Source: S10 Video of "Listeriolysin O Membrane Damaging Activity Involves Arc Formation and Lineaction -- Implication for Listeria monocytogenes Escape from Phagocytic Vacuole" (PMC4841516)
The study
The authors use high-speed atomic force microscopy (HS-AFM) to film how purified listeriolysin-O (LLO), a cholesterol-dependent pore-forming toxin of Listeria monocytogenes, acts on artificial lipid membranes, varying membrane cholesterol and pH. There are no cells.

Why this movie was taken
It is the pH 7.6 condition of a series comparing pH 5.6, 7.6 and 9.6 on the same membrane, DOPC with 20 mol% cholesterol, supported on mica. Buffer: 20 mM MES, 100 mM NaCl, 1 mM EDTA, room temperature. LLO was added to 500 nM after a membrane patch had been located; the moment of addition is not marked in the frames. One panel, 600 nm wide (about 2 nm per pixel). There is no fluorescence: colour is surface height, dark brown low and yellow-white high, with a full scale of 13 nm. The image is built line by line by a scanning tip. One image every 3 s, 100 frames, so about 5 min if none were dropped; no clock is printed.

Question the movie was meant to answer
At neutral pH, does LLO change the membrane, and if so where, in what form and how fast?

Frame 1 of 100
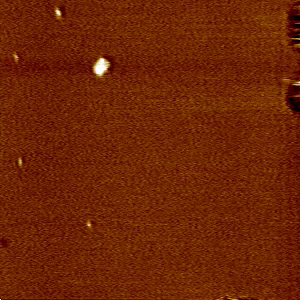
The membrane is still an intact, fluid sheet, with no toxin assembly I can recognise. It is a DOPC bilayer on mica, with cholesterol at one lipid in five, and no cells or repair machinery, so any change must come from lipid, toxin and support. From other work, LLO monomers bind cholesterol through domain 4, diffuse and oligomerise into arcs and rings. Prepores stand about 10–11 nm tall and inserted pores about 7 nm, because each subunit sinks as it unfurls β-hairpins into the bilayer [PMC5381700]. LLO works best at the acidic pH of the phagosome; at neutral pH its monomers aggregate above about 30 °C, yet it can still form pores in cooler conditions [PMC5381700]. This run asks whether it acts at pH 7.6 and room temperature.

The bilayer covers nearly the whole field at one even height, with no arcs, rings or raised patches. At its right margin it gives way to low, streaky notches, probably bare mica at the patch border or existing defects. A sliver of similar streaks, only a few nanometres deep, shows at the lower margin, and a tiny depression lies at the opposite side. These edges matter because they could be where change starts. The few tall particles, the largest roughly 35 nm across, are compact rather than ring-shaped, probably unfused vesicles or aggregates. Whether LLO is already present cannot be told.

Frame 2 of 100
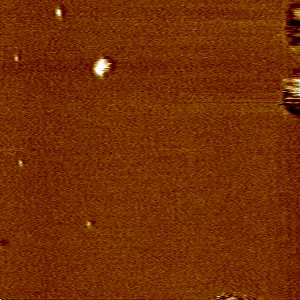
The membrane has not visibly responded over these 3 s: its interior stays level, with no arcs, rings or holes. That does not show that LLO is absent or unbound. Single monomers carried by fluid DOPC would probably move too fast for a tip that builds each image over seconds, so toxin should become visible only once it assembles or slows down.

The compact particles keep their positions, so they are anchored rather than diffusing with the lipid. The largest now has a ragged flank, which fits a soft, loosely held vesicle but could also come from the tip catching it.

The only activity is in the notches at the membrane's margin, where tall streaks differ from one scan line to the next. Weakly held material, lipid or protein, is probably moving there faster than the scan. The notch outline differs by only a few nanometres, too little to call the edge retreating.

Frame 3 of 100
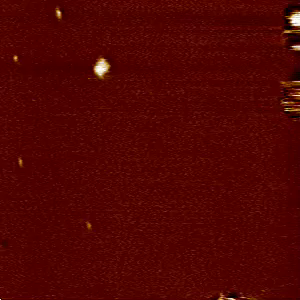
The interior of the bilayer still shows no response to toxin. The whole sheet reads lower than 3 s ago, but evenly and in one step, and it carries no arcs, rings or holes. A real loss of several nanometres would have to start somewhere and spread, so this is almost certainly a reset of the height zero, not thinning or lipid loss.

The largest particle has regained a compact, rounded outline. Its ragged flank was therefore a passing disturbance, probably by the tip, and not the start of a vesicle breaking up. The smaller particles remain anchored.

Material in the right-hand notches keeps rearranging: a tall compact mass now sits in the upper notch, while the lower one still changes from line to line. This could be lipid or protein held loosely on exposed mica, and streaks like these cannot identify LLO. The rim around these notches has not clearly retreated. The sliver at the lower margin, however, now reaches roughly 15 nm into the sheet, so this defect is probably opening, too early to say whether toxin, line tension or tip is responsible.

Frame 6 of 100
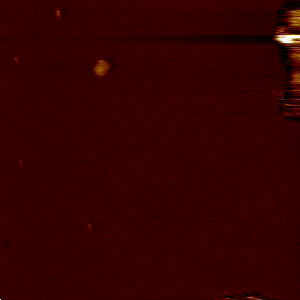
The bilayer has begun to lose ground at its right margin. The narrow bridge of membrane between the two notches has given way step by step over these 9 s, leaving one continuous gap. Along its upper part the rim has moved inward by roughly 15–20 nm, while its lower end has barely moved. The loss builds from frame to frame instead of flickering. The shallow defect at the lower margin meanwhile holds at about its earlier depth.

The open space is not simply bare mica: tall material fills much of it, some now in steadier patches. LLO assembling at the edge and taking lipid with it could produce both the retreat and the deposit, but no arc or ring is resolved. Line tension pulling back a thin lipid bridge, or scraping by the tip, remains possible.

Away from the margin the sheet is uninterrupted. The anchored particles keep their outlines, and their dimming together with the background fits a height rescaling, not flattening.

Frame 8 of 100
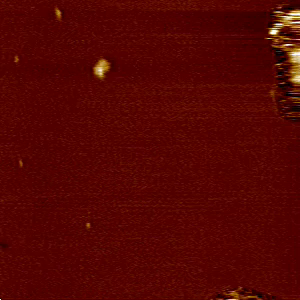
The membrane is now being lost at two separate places, which makes a toxin-driven attack from the edges more likely than the chance collapse of one lipid bridge. The defect at the lower margin, which had paused at about 15 nm deep, has grown over these 6 s into a mound-shaped gap reaching about 25 nm into the sheet. At the right-hand gap, the upper and middle rim has retreated roughly another 10–15 nm, well beyond the few nanometres of drift shown by the anchored particles, while its lower end has hardly moved.

Tall material in the right-hand gap persists from frame to frame as two lumps that now almost join. LLO is probably accumulating there with lipid, perhaps because exposed bilayer edges favour assembly, but no arc or ring is resolved and tip damage is not excluded. The interior of the bilayer remains continuous; its overall brightening, shared by the particles, is a height reset.

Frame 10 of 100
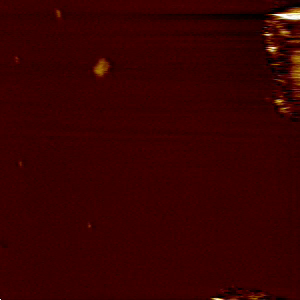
The membrane keeps eroding from its right-hand rim, with loss along the upper and middle stretch. There the rim retreats roughly another 5–10 nm in 6 s while the anchored particles barely move, so this is lost bilayer rather than drift. The lower end of this gap has scarcely advanced. The breach at the lower margin has stopped deepening, although it widens along the margin, so loss is local and uneven.

Compact tall spots, 10–20 nm across, now sit just inside the receding rim, some near the same places over the last 3 s, and the older lump beyond them persists. LLO may be assembling where the exposed edge gives it access to lipid and cholesterol, leaving toxin–lipid deposits as the front moves on. Still, I can resolve no arc or ring, and lipid loosened by the tip could look similar.

The interior shows no pores; its darkening again fits a height reset. If LLO is at work, it is extending existing edges rather than puncturing the sheet.

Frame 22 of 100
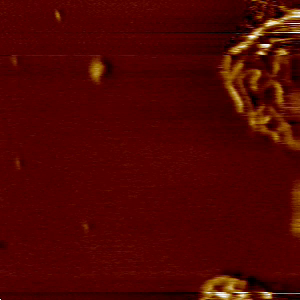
LLO now looks to be the agent of membrane loss: the tall debris at the receding edges has resolved into curved ridges about 15 nm wide and some 60 nm long, the form expected of oligomerised toxin. Arcs are clear within about 12 s of my last note, so pH 7.6 does not prevent assembly here. They read as smooth ridges in some scans and as speckle in the next, so tip tracking, not only the toxin, decides when arcs look whole. Few if any close into rings, and their subunits are not resolved.

Over 36 s the right-hand rim recedes roughly 75 nm after allowing for drift, about its earlier pace, and its lower end now advances too. Arcs line much of this edge, where they probably lower its line tension and make further opening cheaper. Behind it, hooked arcs keep similar shapes for at least 6 s, suggesting that they are left immobilised. The lower breach has resumed deepening, to about 60 nm, and also contains arcs.

The bilayer interior remains unpunctured. A raised patch appears at the right margin in this scan alone, with nothing there 3 s earlier, so it is not yet safe to call it an assembly site.

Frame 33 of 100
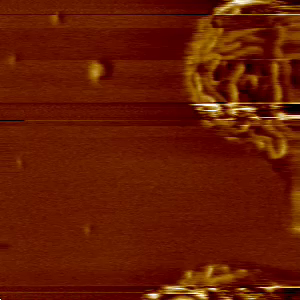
The LLO front keeps taking membrane and leaves successive generations of arcs behind it. Over 33 s the leading rim of the right-hand gap recedes another 70 nm or so, about 2 nm/s as before, while the anchored particles barely shift. One long ridge now far inside the gap stays in place throughout, and another, close to the rim early in this interval, lies roughly 100 nm behind it. These assemblies are therefore not carried along with the edge. They are probably trapped on the mica, so continued opening needs fresh LLO to assemble at each newly exposed rim. Crowded, roughly parallel arcs just behind the front fit this, and its steady pace suggests that toxin supply is not yet limiting.

Retreat remains uneven: the lower end of this gap nearly stalls at a hooked arc, while the lower breach spreads mainly sideways, by over 100 nm on one flank. Away from the edges, the bilayer still shows no arcs or pores. The raised patch at the right margin vanished for three scans in a row, when that strip read slightly below the bilayer, then returned. It probably reflects how the tip rides over a newly opened edge or loose material there, not a stable toxin assembly.

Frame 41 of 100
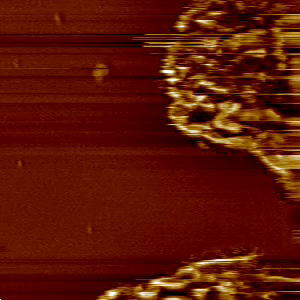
LLO is still opening the membrane at an undiminished pace: the right-hand rim recedes roughly 55 nm in 24 s after allowing for drift, again about 2 nm/s. The lower breach reaches about 90 nm further along one flank. The bilayer between the two gaps narrows to roughly 120 nm at its thinnest, yet its interior shows no arcs or pores.

One assembly now does close, or nearly so. A ring about 35 nm across, with a low centre, sits at the right-hand rim and holds its place for about 12 s amid arcs while the rim recedes past it, so pH 7.6 permits rings as well as arcs. It then becomes unreadable among fragmented ridges. Whether it inserted is unresolved.

The gap's lower end, stalled at the hooked arc, extends again along the right margin. The raised patch there switches off and on between successive scans, twice returning after the same strip had read low, and is absent in the last two. Where it is absent a low gap with streaky contents lies in its place, so the membrane there is already breached and the patch is a tip effect over that breach.

The arcs' current fragmented look is mostly poor tip tracking, since they were intact 9 s ago after an equally broken scan.

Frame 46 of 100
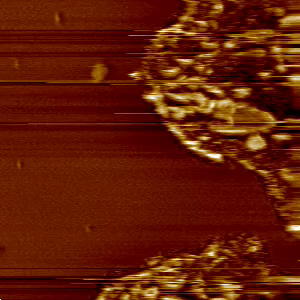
LLO keeps advancing from the membrane's edges, and material left behind the front now gathers into a patch. In ground the front had already passed, which earlier read partly below the bilayer between arcs, a level, lens-shaped area now stands above the parent bilayer and becomes sharply outlined by ridges. It was therefore probably built there from shed lipid and LLO, rather than being a piece of the original sheet left standing. Beside it a compact mass about 40 nm across appears in one scan and then stays put, possibly more lipid and toxin shed from the edge.

Along the lower flank of the right-hand gap the long ridge gives way to speckles for several seconds, then another continuous arc roughly 100 nm long lies further out, at the new rim. LLO may assemble again on freshly exposed edge, but the same linings have looked whole and broken in alternate scans, so I cannot be sure how much of this is turnover.

The front still recedes about 2 nm/s, but the outer flank of the lower breach barely moves. The bilayer neck between the gaps thins to roughly 50–60 nm, with no pores in it. The earlier ring can no longer be picked out among the debris, so its fate is unknown.

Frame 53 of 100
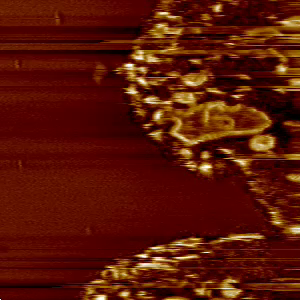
LLO and lipid left behind the front are building a larger patch while the edge itself moves on. The ridge-bounded patch lengthens toward the rim over the first 9 s, into ground the front had already cleared, and becomes continuous with neighbouring arcs. As the rim recedes, it is left as a separate island about 200 by 85 nm with an almost unbroken border. Its interior is level but stands above the parent bilayer on the same scan lines, so it probably contains toxin as well as lipid; an LLO lining may keep its edge from retracting.

Within the island, a curled assembly about 30 nm across holds its place for some 18 s around a low centre. It looks nearly ring-shaped at first, then more like an open hook. It could be an arc lining a small pore, but its depth is unresolved. The compact mass beside the island now shows a raised rim, so it may be a smaller rimmed patch, not amorphous debris.

The main front still recedes about 2 nm/s, and its long lower arc breaks into spots. The upper edge of the lower breach reads as an almost continuous ridge over 300 nm long in one scan and as spots with a straight piece of roughly 90 nm in the next, so a lining is probably present but only sometimes traced by the tip. The neck narrows to about 35 nm, still intact.

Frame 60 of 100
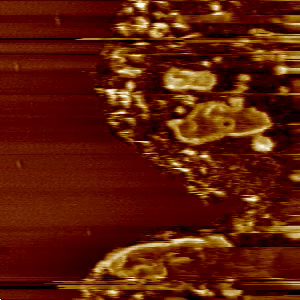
LLO now seems to have closed a ring inside the patch behind the front, as well as eating in from edges. The curled assembly in the island closes within 3 s into a ring about 35–40 nm across and keeps its low centre for 18 s, firmer evidence for ring closure at pH 7.6 than the earlier ring. The size fits LLO rings measured elsewhere at pH 7.4, with a radius near 19 nm [PMC5381700]. The centre reads only down to about the height of the parent bilayer, well above the floor of the gap, so a hole through the patch is possible but not shown; a blunt tip could also fail to reach the bottom.

The island loses its upper lobe toward the front, then shows a new ridge along the shortened margin, so its lining is not permanent protection. Beside it, small patches join into a rimmed block about 100 by 45 nm, probably shed lipid that fused and was lined with LLO.

The main front recedes another 45–65 nm and overtakes the largest anchored particle, which disappears. The neck has been eaten away, joining the gaps within view. The nearly static edge of the lower breach now reads as one ridge of about 280 nm. Since it had read almost whole once before, and as fragments in between, the lining probably persisted and is simply better traced now.

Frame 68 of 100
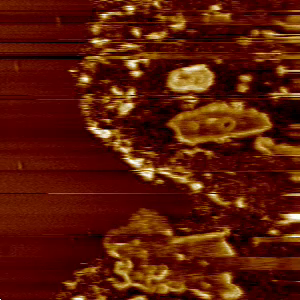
LLO's long linings can break. Along the lower breach, the ridge traced over about 280 nm breaks at its outer end within 9 s and leaves tightly looped arcs behind; these stay sharply resolved, so here the change is more than poor tracking. That flank resumes retreat behind a speckled edge, and the membrane tongue above shrinks away from the surviving ridge. A linked lining therefore does not hold the edge still.

Over the last few seconds a low, fuzzy lobe about 80 nm wide spreads beyond the old ridge, onto the bilayer side. It may be loosened lipid with toxin, but poor tip tracking is possible.

The main front recedes about 30–50 nm in 24 s, perhaps slightly slower than before along its middle. Behind it, the island's ragged margin smooths and the neighbouring block shortens and rounds, as line tension would do to patches that remain fluid. The island's ring keeps its low centre in place throughout, now about 40 s after closing, so the assembly is stable, whether or not it pierces the patch. The parent bilayer's interior stays unpunctured.

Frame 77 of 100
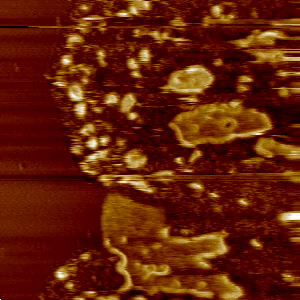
LLO is probably converting some membrane into toxin-loaded patches while it removes the rest. The fuzzy lobe was real, not poor tip tracking: over about 15 s it spreads into a level sheet roughly 125 by 90 nm, then nearly holds its leading edge as the tongue above and beside it is eaten away. It stands above the adjoining bilayer on the same scan lines, so it is unlikely to be bare bilayer. Dense LLO held among lipid is my best guess. Ejected lipid that settled as an extra layer is an alternative, since plateaus of that kind were inferred when another toxin of this family inserted into supported bilayers [PMC4381977]. The island also stands above the bilayer, so both may be the same kind of material.

Below the sheet, the looped arcs give way to one wavy lining about 110 nm long. The main front recedes 50–65 nm in 27 s, and more along its lower flank, so the slowdown I suggested did not last. Shed fragments increasingly form rounded patches of 20–45 nm instead of arcs. The island's ring persists, now over a minute after closing.

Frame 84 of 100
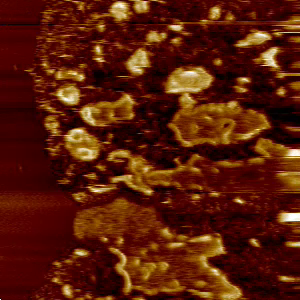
LLO's receding front now sheds lipid that gathers into rimmed patches, and toxin seems to assemble within them. Behind the front, small fragments first smear into mobile, streaky material, then settle within about 12 s into a patch roughly 105 by 55 nm. A second patch, about 70 nm across, appears in a single scan where there were only loose spots, then gains two curled assemblies. One surrounds a low centre like a ring, a second candidate pore site, though 3–6 s is too short to call it stable. Between the island and the raised sheet, other streaky material resolves within a few scans into a branching set of arcs over 100 nm across. Fusion driven by line tension probably also fills the cleft between the two lower lobes.

The parent rim recedes another 30–50 nm in 21 s, around its usual pace. The raised sheet, until now almost stationary at its leading side, advances there by about 55 nm against the bilayer, keeping pace with the nearby rim; this fits continuing conversion into toxin-loaded membrane. The island's ring keeps a low centre but lately looks like a hook joined to the margin, so its closure may not be permanent.

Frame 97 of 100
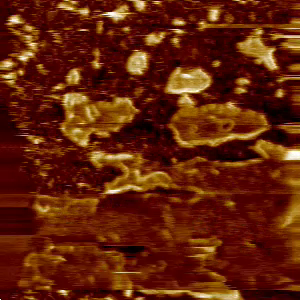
LLO's debris field is consolidating behind the front while the front keeps moving: the parent rim recedes roughly 45–75 nm in 39 s, perhaps slightly slower than 2 nm/s. Neighbouring patches join the rimmed block one after another, within about 27 s, enlarging it to roughly 150 by 100 nm. Its former border arc stays put as an internal ridge, so lipid probably flowed around an assembly held in place. The patch with two curled assemblies shrinks within 6 s, so that candidate pore did not last. The island's ring again looks closed around a low centre; its hooked look was not lasting opening.

The raised sheet's tip advances another 55 nm, narrowing as gaps close in from both sides. Then, in the last scan, the lower third loses most outlines and reads at an intermediate, smoothed height, starting sharply at one scan line. The outline of the lower gap still shows faintly within it. A change in how the tip follows the surface is therefore more likely than new lipid spreading, and whether the sheet is still there cannot be judged.

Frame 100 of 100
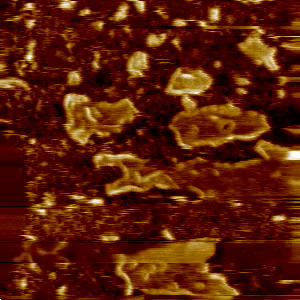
LLO has finished with most of the membrane as the movie ends, and the large raised sheet is gone. When the smoothed lower third becomes readable again within 3 s, the wavy lining and the lower patch are back in view. The sheet, which filled the space above them 6 s earlier, is not: that area reads slightly below the bilayer and carries only speckle, like other cleared ground. Its loss within two scans, after about 80 s of growth, is far faster than the front's erosion. It may have detached or broken up on its own, but it coincides with the disturbed scan, so the tip may have swept it away. Either way it was loosely held.

The last strip of parent bilayer loses about 20 nm in 9 s in places, near the usual pace, though its rim is uneven and hardly moves along one stretch. Spots at its upper end give way to a new arc about 60 nm long. Below, a thin strip seems to widen over 6 s into a level lobe on the lower patch, but abrupt line offsets cross it, so fusion of shed lipid is only a guess.

The island's ring keeps its low centre more than two minutes after closing, the most durable ring here. In this movie, then, LLO probably acts at pH 7.6 mainly by arcs eroding edges; the parent bilayer was never seen punctured.

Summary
From other work, LLO binds membrane cholesterol, oligomerises into arcs and rings, and inserts β-hairpins to open pores. Here it probably acts mainly from bilayer edges. The sheet starts intact, with defects only at its margins. The lower one deepens by 6 s, the right-hand rim retreats by 15 s, and from about 36–39 s curved ridges typical of LLO oligomers line the receding edges. The main front then moves roughly 2 nm/s, perhaps slower late on, while older arcs stay behind, probably held by mica. The two gaps join in view by about 177 s. Behind the front, in ground already cleared, shed lipid and toxin gather into rimmed patches that stand above the parent bilayer and fuse. One patch, the island, gains a ring about 35–40 nm across, closed by about 160 s and still low-centred at 297 s. A raised sheet spreads from about 200 s and disappears at about 290 s. By then only a strip of parent bilayer remains in view, never seen punctured.

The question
Yes: at pH 7.6 the membrane changes within minutes. Loss starts at existing edges, and LLO appears mainly as arcs and linings, with few rings. Frame 1 shows the nearly intact sheet, frames 6–8 the retreat at two sites, frames 22–41 arcs lining the front, frame 68 the ring in an island, and frame 100 the near-complete loss. Where and in what form are answered clearly. How fast is only partly answered: front speed is measurable, but the delay after toxin addition is not. This movie has no toxin-free scan. In the cholesterol-free companion (pH 5.6, with LLO, also one image every 3 s) the bilayer edge moves only a few nanometres beyond drift over some 24 min of repeated scanning, so tip damage alone is an unlikely cause, though that membrane and pH differ. Insertion and full perforation are unresolved: the ring's centre reads near bilayer height, not at the gap floor. One movie per condition cannot rank the pH values.

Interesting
First, attack here stays at edges. In the pH 5.6 companion with the same lipid, isolated assemblies also appear inside the bilayer, tens of nanometres from any edge. LLO may nucleate less often within intact membrane at neutral pH, perhaps because it binds less. This rests on one movie each; counts of interior and edge assemblies in repeats at equal bound toxin would test it.

Second, the only ring lasting minutes forms in a rebuilt island, not in the parent sheet; one at the rim is readable for about 12 s. Confinement may raise toxin density or slow its diffusion enough for closure. This is tentative; ring counts against island size and toxin dose would test it.

Third, the front keeps its pace while its linings look whole in one scan and broken in another. Some of that is tip tracking, so how often linings truly break is uncertain. Dissolution may be limited by toxin assembly at the edge. I am fairly sure of the pace, less of the cause; washing out toxin mid-movie, varying its dose and imaging the edge more gently would test it.

Fourth, the raised sheet spreads against intact bilayer for over a minute, then vanishes within two scans. It could be dense prepores among lipid, or ejected lipid settled as an extra layer, as inferred for suilysin [PMC4381977]. Its spread and loss are clear, its composition a guess, and the tip may have removed it. Height profiles against bare mica, a disulfide-locked LLO that cannot insert, and fluorescent toxin and lipid could separate these.

